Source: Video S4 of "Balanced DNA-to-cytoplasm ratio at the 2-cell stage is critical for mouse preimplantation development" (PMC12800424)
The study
The authors change the ploidy and cytoplasmic volume of parthenogenetic (unfertilised, activated) mouse embryos, culture and film them, and compare their early development.

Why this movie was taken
Two metaphase-II oocytes, zona removed, were electrofused and activated together. Doubled-Dip (left) is diploid with doubled cytoplasm, a DNA-to-cytoplasm ratio half that of a normal diploid. Doubled-Tet (right) was treated with cytochalasin B to block polar body extrusion: tetraploid, same volume, normal ratio. Three Doubled-Dip examples are stacked in rows, with labels giving the authors' classification; one Doubled-Tet is at top right. Each has bright field (single mid-plane, for cell outlines) and H2B-EGFP (white; histone, marks chromatin; Z-projection of spinning-disk confocal slices). The clock shows hours:minutes after activation, 33:00 to 77:00, about 15 min per frame judging by the frame count. Panels may go black before the end. Scale bar 20 µm.

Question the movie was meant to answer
How do nuclei and cells divide, from the 2-cell stage on, in double-sized embryos with diploid or tetraploid DNA content?

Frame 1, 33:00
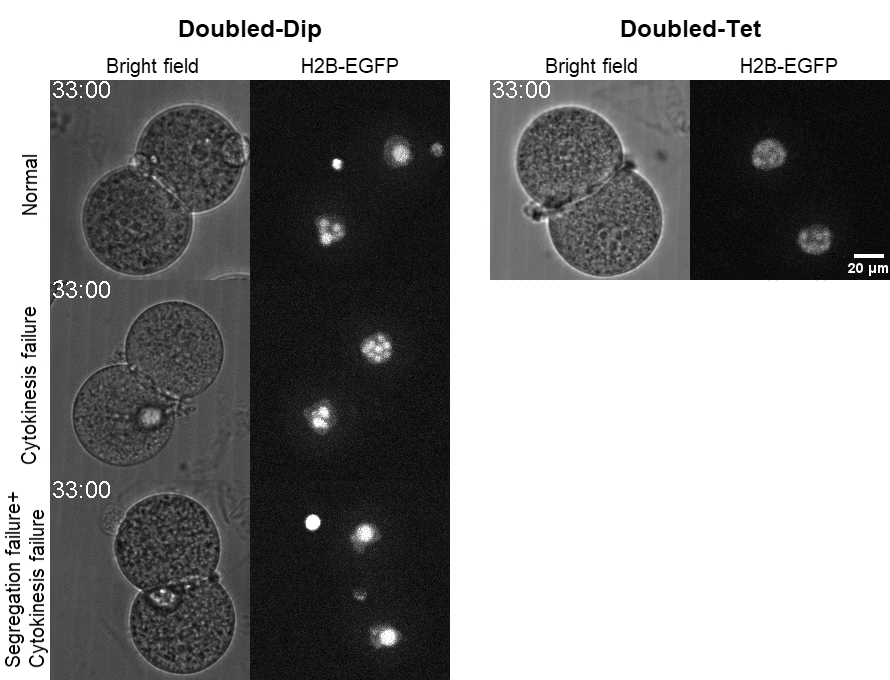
These are two-cell parthenogenetic mouse embryos, each grown from two fused oocytes. Each blastomere must replicate its genome, activate embryonic transcription, build a spindle, separate the chromatids and place a cleavage furrow between them. In mouse, early spindles assemble without centrioles and the spindle checkpoint is relatively weak, so the balance between chromatin and cytoplasm could matter. The comparison keeps volume constant and changes ploidy, asking whether a diploid genome can still direct segregation and cytokinesis in doubled cytoplasm.

All four embryos have completed their first cleavage and are in the second cycle. Each blastomere is about 70 µm across, as expected for doubled volume, and holds one H2B-EGFP-marked nucleus. The rounded nuclear profiles and absence of metaphase plates indicate interphase. Doubled-Tet chromatin is finely speckled through large, round nuclei, whereas Doubled-Dip chromatin is gathered into bright clumps. That probably reflects chromatin around nucleolar precursor bodies or in chromocentres, although cycle stage, reporter level or embryo health could contribute.

In the top and bottom Doubled-Dip embryos, two extra H2B signals coincide with small bodies against the blastomeres, probably polar bodies. Doubled-Tet shows none, consistent with blocked extrusion. The middle embryo's refractile inclusion carries no H2B signal, so it is not the nucleus. The failures named by the labels have not yet occurred.

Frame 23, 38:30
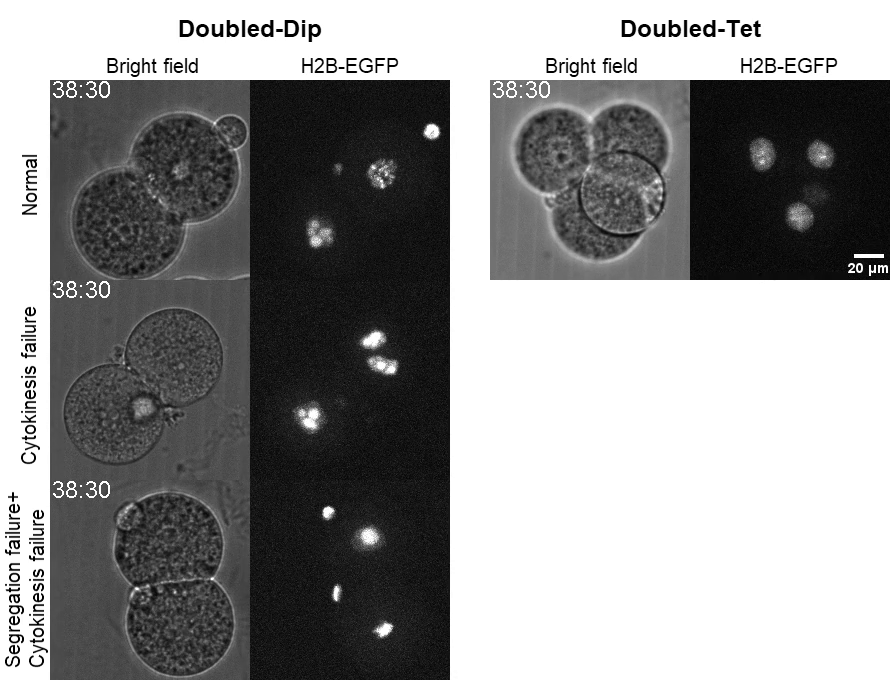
The tetraploid embryo has completed its second cleavage, while the Doubled-Dip embryos lag. In Doubled-Tet, one blastomere condensed its chromosomes at 33:30 and had divided by 34:45; the other condensed them at 34:00 and had divided by 35:45. Their chromatin then decondensed into rounded interphase nuclei, one faint and probably out of range.

In the middle Doubled-Dip embryo, the upper blastomere has segregated chromatin without dividing. Its chromosomes condensed at 34:30, were still together at 36:00, and formed two masses about 29 µm apart by 36:15, a longer mitosis than either tetraploid cell's (45 and 75 min). No furrow appears, and the masses then move to about 18 µm apart, becoming lobed nuclei in one round cell. Segregation and furrowing have therefore uncoupled. Possibly the spindle carrying few chromosomes was too small to signal effectively to the distant cortex; a weak actomyosin ring is an alternative.

Its sister remains in interphase. The other two embryos are entering mitosis. In the top embryo, the upper nucleus collapsed into a compact mass at 38:00 and is now a spread of separate condensed chromosomes, as in prometaphase. In the bottom embryo, the lower blastomere's chromatin has just compacted.

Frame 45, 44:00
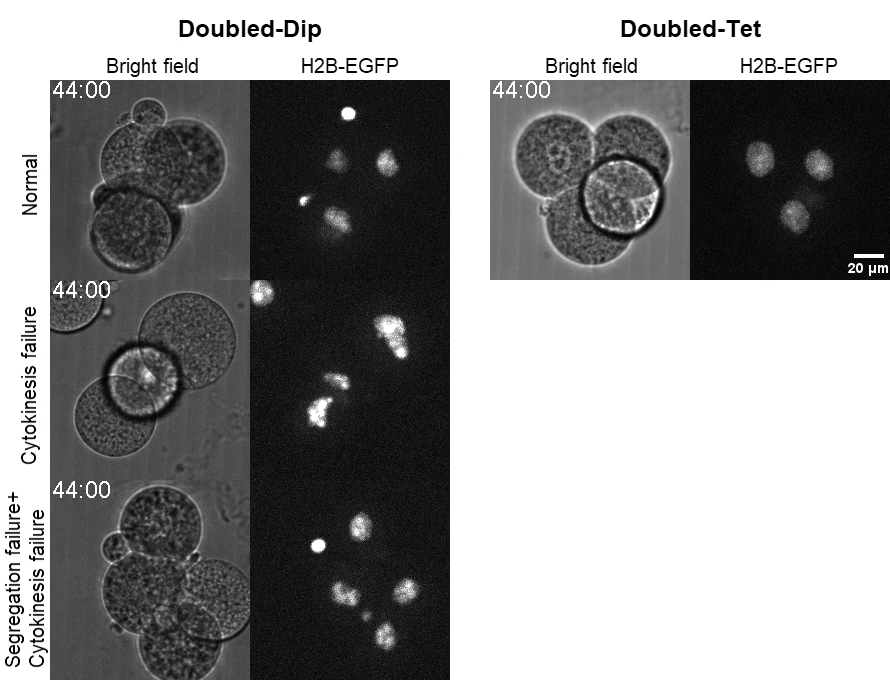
The Doubled-Dip embryos have now gone through their second mitosis, and five of their six blastomeres cleaved, so a diploid genome can still organise division in doubled cytoplasm. In the top embryo, the upper blastomere divided by 39:30; the lower one separated its chromatin by 40:15 and was two cells by 41:15. Both blastomeres of the bottom embryo had scattered, condensed chromosomes at 39:30 and became four cells by 41:15, so its labelled failures must come later.

In the middle embryo, the delayed blastomere condensed its chromosomes by 41:15, segregated them by 42:15 and cleaved by 43:00. Its sister stays one cell, with its two lobed nuclei now touching: a three-cell embryo with one binucleate cell. Because similarly sized cells cleaved, low DNA content alone does not dictate furrow failure; it may instead leave little margin, so small differences in spindle position or cortical signalling decide the outcome.

Doubled-Tet remains in interphase with smooth, round nuclei. Many Doubled-Dip nuclei are lobed, perhaps because they reformed recently.

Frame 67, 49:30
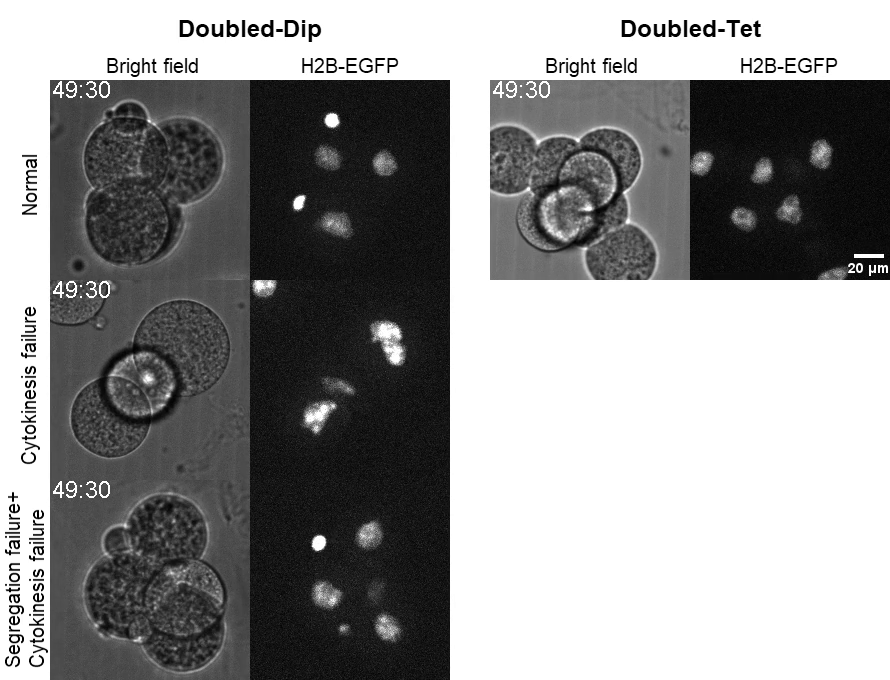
The tetraploid embryo completes its third cleavage, while all the Doubled-Dip blastomeres remain in interphase. In Doubled-Tet, one blastomere aligned its chromosomes in a compact metaphase plate at 46:45 and had separated them by 47:00; the others followed between 47:45 and 48:00. At 48:00 about eight chromatin bodies are detectable, some faint, so all four cells have probably divided. By 48:30 the visible chromatin had decondensed, and by 49:30 only six or seven nuclei are in range. Cell diameter falls from about 53 to 44 µm, as expected when volume halves without growth, so DNA relative to cytoplasm doubles again.

The Doubled-Dip embryos are not clearly stalled: they divided about 5–8 h later than Doubled-Tet, whose third division came 12 to 13 h after its second. In the bottom embryo the nuclei round up, supporting recent reformation, and one dims, probably as its cell moves out of range. In the middle embryo most nuclei stay lobed and clumped, so recent mitosis alone is a weaker explanation there; imperfect chromosome gathering is possible. Its binucleate cell remains undivided.

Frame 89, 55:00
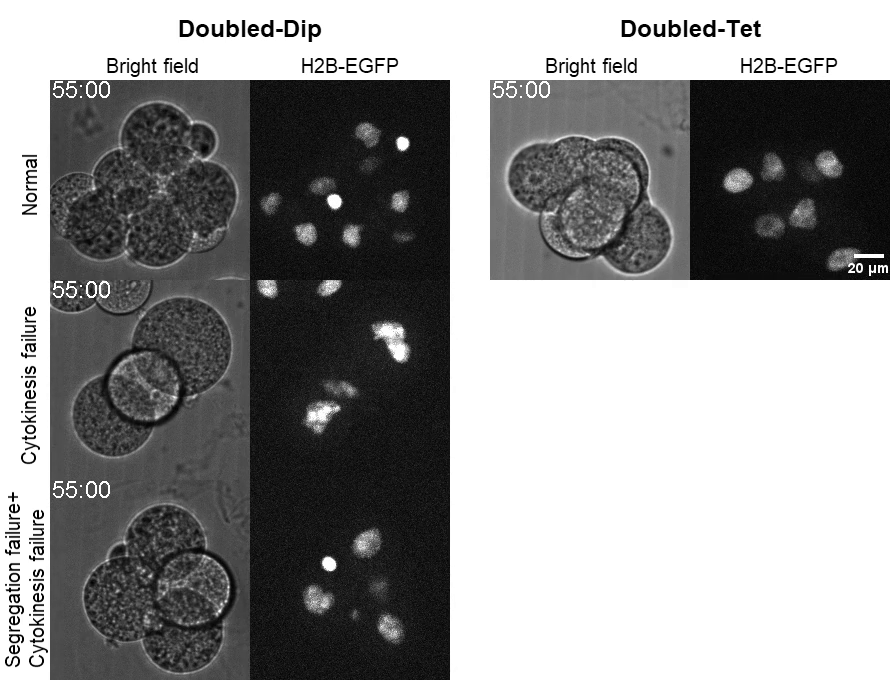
The top Doubled-Dip embryo completes its third cleavage, so a diploid genome can still drive normal-looking division in these enlarged cells. Two blastomeres have condensed chromosomes at 51:15 and have divided by 52:15. A third segregates by 53:00, while the last compacts its chromosomes into a three-armed mass at 53:15, spreads them again by 53:30 and separates two sets at 54:00. The arms were therefore transient and did not prevent segregation; they may reflect chromosomes not yet captured evenly by the spindle. Eight nuclei are now visible, two faint, plus two polar bodies. This embryo took about 12.5 to 14 h between divisions, close to Doubled-Tet, so its lag seems inherited from an earlier cycle.

The middle embryo's nuclei stay clumped and lobed. Its binucleate cell has gone over 18 h without another mitosis, suggesting delay or arrest, although a neighbouring embryo's cell divides beside it by 54:00. The bottom embryo, last divided around 40:30, is also still in interphase.

In Doubled-Tet, the cells flatten together and their boundaries smooth, probably the start of compaction, which in mouse depends on E-cadherin adhesion and cortical tension.

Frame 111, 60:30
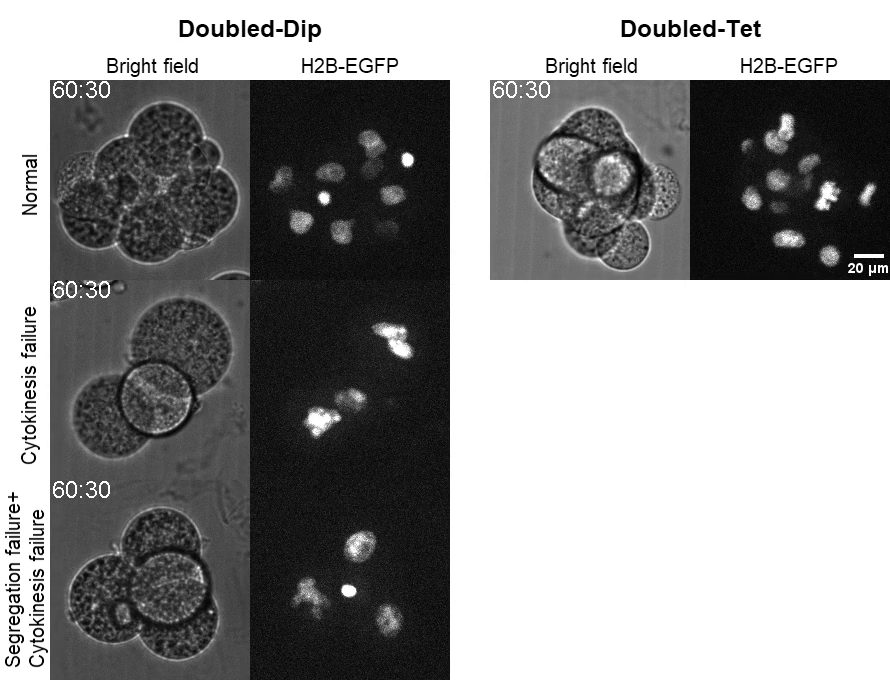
The tetraploid embryo enters its fourth cleavage wave, about 11 h after its third. Two blastomeres have scattered, condensed chromosomes at 57:45 and separate them by 58:15 and 58:30; by 58:45 there are other condensed masses beside smaller reforming nuclei. At 60:30 about twelve chromatin bodies are visible, one or two still condensed, so the wave is asynchronous and unfinished. The cells have also rounded and their boundaries have reopened, so the earlier flattening was not stable compaction. Mitotic rounding probably contributes: mouse blastomeres are known to round up and bulge from compacted embryos as they divide (PMC2781390).

In the bottom Doubled-Dip embryo, the left blastomere fails division. Its chromosomes condense at 57:45, form an elongated mass at 58:45, and end as one dimmer, armed mass in an undivided cell. It probably left mitosis without separating its chromatids. The chromosomes stayed condensed for about 1.5 h, against 30–60 min in the tetraploid cells, so the cell did not simply rush out; it may have waited on a faulty spindle and then slipped past a weak checkpoint. Between 59:00 and 59:45 the cell stretches and indents, then rounds up again, probably an abortive furrow.

The top embryo stays in interphase. The middle embryo's binucleate cell, now 24 h without mitosis, looks increasingly arrested.

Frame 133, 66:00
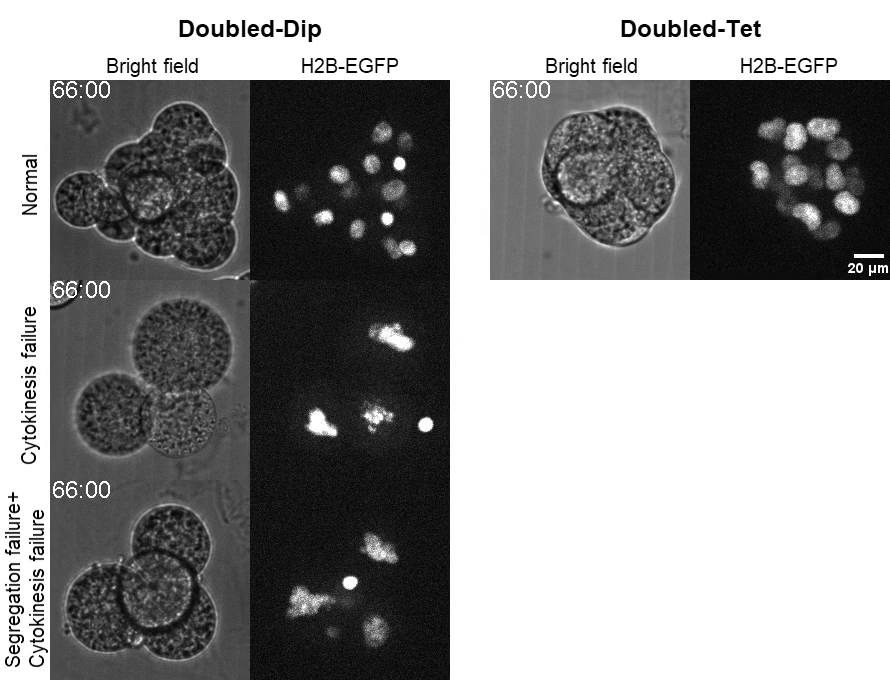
The tetraploid embryo completes its fourth cleavage wave and compacts. Its last condensed chromosomes separate at 61:15 and have decondensed by 62:15, and cell boundaries then flatten into an increasingly smooth shared contour by 66:00, with about 13 to 14 nuclei in range. Compaction after mitosis ends fits the idea that rounding had loosened it, with E-cadherin adhesion and cortical contractility probably restoring it.

The top Doubled-Dip embryo divides again, about 11 h after its third cleavage. A first blastomere condenses its chromosomes at 61:45 and separates them by 62:15, a second follows by 62:45, and others divide one after another until paired small masses at 65:00 become about a dozen small nuclei by 66:00. Its outer cells still bulge, as expected so soon after mitosis.

In the bottom embryo, a second blastomere fails. Its chromosomes condense at 61:30, scatter by 62:15 and form a plate-like mass at 63:15–63:30, then become one dimmer, irregular mass in an undivided cell by about 64:00. A mitosis of over 2 h, with chromosomes gathered but not visibly separated, fits delay followed by slippage better than premature exit.

The middle embryo's right blastomere compacts its chromatin at 64:45, then scatters it by 66:00, a delayed mitotic entry; the binucleate cell remains undivided.

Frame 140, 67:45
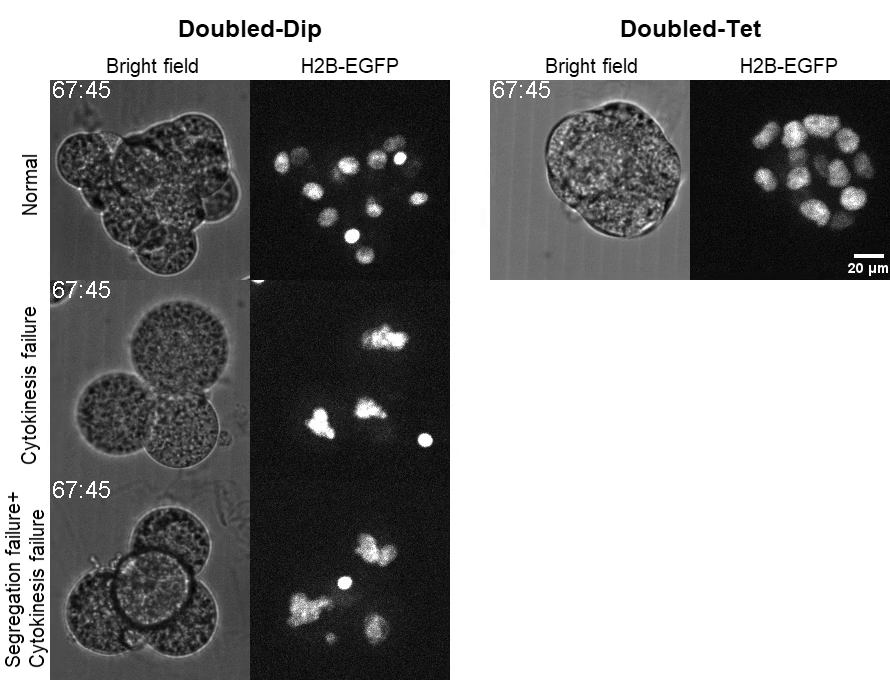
The last lagging blastomere in view in the top Doubled-Dip embryo carries out a complete division. Its large nucleus condenses by 66:30, the chromosomes are still together at 67:00, and by 67:15 two compact sets have separated, with a new boundary between the daughters by 67:30. Their chromatin then starts to decondense. Chromosome separation within about 15 minutes indicates a functional spindle, even in a diploid genome. Some inner boundaries have become hard to follow, but outer cells still bulge with notches between them, so compaction is not established.

In the middle embryo, the right blastomere follows a different course. Its scattered chromosomes gather into a narrow, plate-like bar by 66:30, but by 67:00 there is one bright, lobed mass displaced toward one side, and the cell stays undivided. A rounded haze of H2B signal has appeared on the opposite side of the cell, probably a second chromosome set out of range. Segregation has therefore probably occurred without a furrow, as in this embryo's binucleate cell, although one plane cannot prove it.

In the bottom embryo, the upper nucleus resolves into two joined lobes, probably as nuclear envelope reforms around poorly gathered chromosomes. Doubled-Tet remains compacted and in interphase.

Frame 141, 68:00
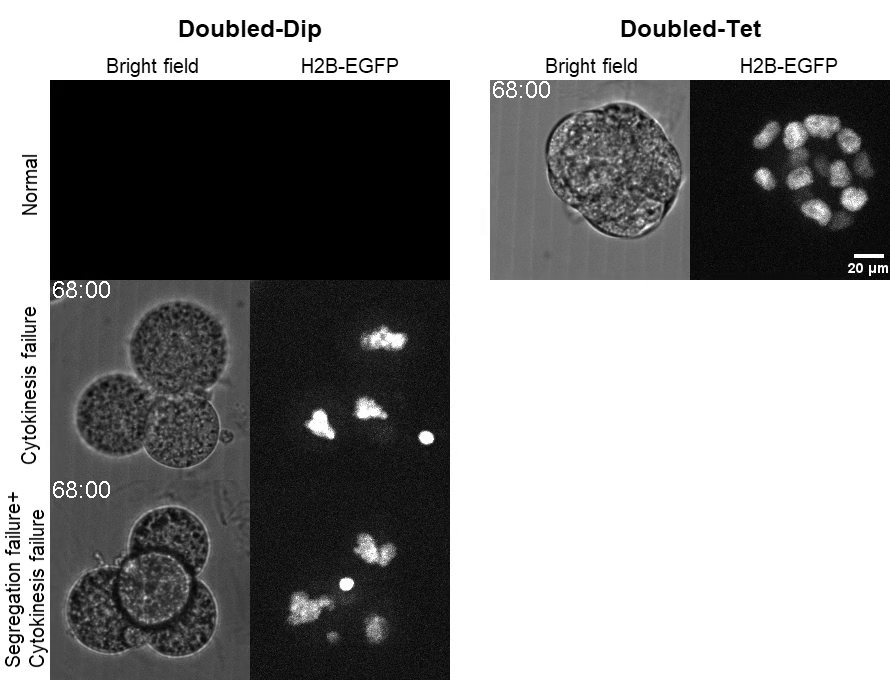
None of the embryos still in view visibly changes its cell-cycle state over these 15 minutes. The top Doubled-Dip record ends here, so its blank panel says nothing about that embryo's fate. It was last seen with many small, separate nuclei and outer cells still bulging: diploid chromatin had supported repeated divisions in doubled cytoplasm, but whether the embryo would later compact is unknown.

In the middle embryo, the right blastomere remains one round cell with a single bright, lobed chromatin mass. With no furrow about an hour after its mitosis, delayed cytokinesis looks less likely than failure. The faint haze across the cell from the mass keeps its place, as an out-of-range second nucleus would, which supports separation without proving it.

The bottom embryo's joined and irregular nuclei also persist, so their shapes are not just a brief stage of nuclear reassembly. Doubled-Tet keeps its smooth shared contour and interphase nuclei, indicating that compaction is holding between divisions.

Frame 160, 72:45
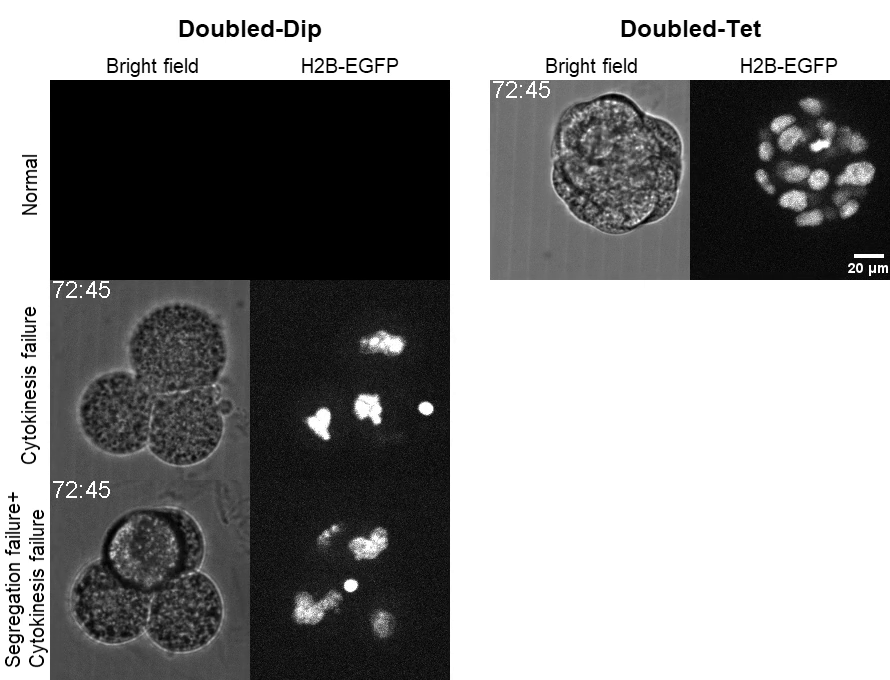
The tetraploid embryo goes through most of its fifth cleavage wave, about 10.5 h after the start of the previous one, so a normal DNA-to-cytoplasm ratio still supports repeated division. A first cell condenses its chromosomes at 68:15 and has separated two compact sets by 68:45; at 69:30 scattered chromosomes coexist with paired parallel bars, probably anaphase. The wave is asynchronous: at 72:30 one cell still holds a condensed plate, and at 72:45 a mass little more than half that size remains among roughly 17 to 20 detectable nuclei, probably one of its two daughter sets. Cells bulge outward as divisions proceed, then flatten back into a smoother contour, supporting the idea that mitotic rounding temporarily loosens compaction.

No Doubled-Dip blastomere in view completes a division. In the middle embryo, the right blastomere's chromatin enlarges but stays lobed, consistent with interphase decondensation after failed cytokinesis. The binucleate cell has gone about 36 h without another mitosis, so long-term arrest is likely. In the bottom embryo, the overlying blastomere shifts and several small chromatin pieces come into view within it; these could be a fragmented nucleus or scattered chromosomes.

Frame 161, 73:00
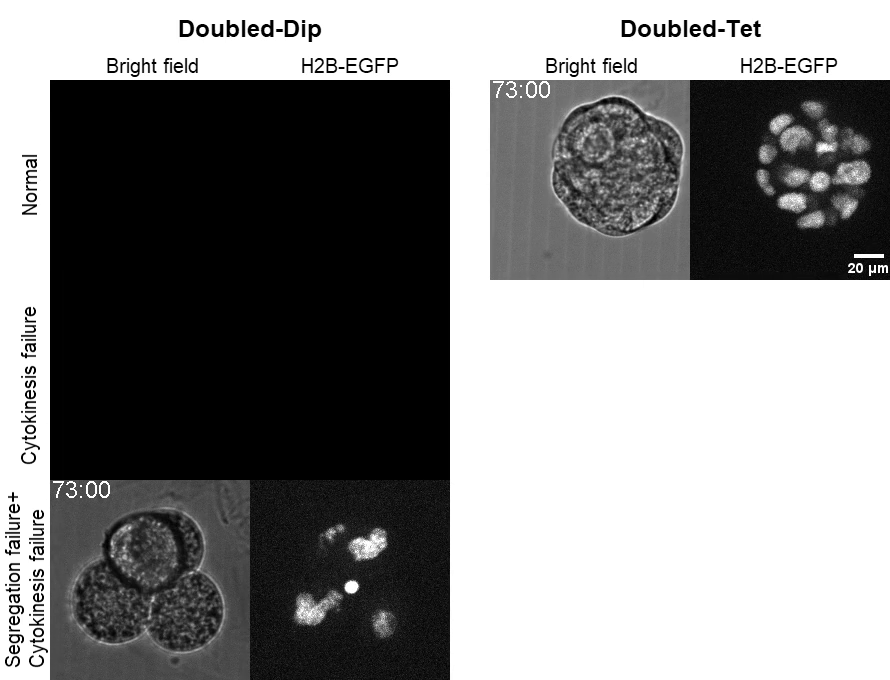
The last lagging cell in Doubled-Tet appears to be leaving mitosis. The remaining condensed mass keeps shrinking and losing its brightest part within 15 minutes, and it is already well under the size of an undivided plate, so it is probably one daughter set decondensing, with its partner hidden among neighbouring nuclei. Other nuclei stay in interphase and the embryo keeps its smooth shared contour, so compaction holds around this late division. A round outline about 24 µm across has come into focus near one side. A large nucleus overlaps it in projection, but that nucleus is only about 16 µm across, so the outline is more likely an early fluid cavity than a nuclear boundary.

The middle Doubled-Dip record ends here, leaving the embryo's fate unknown. It was last seen with three cells and lobed, clumped chromatin, its binucleate blastomere never having cleaved. Its failed divisions had left it far behind the tetraploid embryo despite similar total volume.

The bottom embryo's irregular nuclei and small chromatin pieces barely change. Fifteen minutes of stability slightly favours a fragmented interphase nucleus over chromosomes moving through mitosis, without settling the matter.

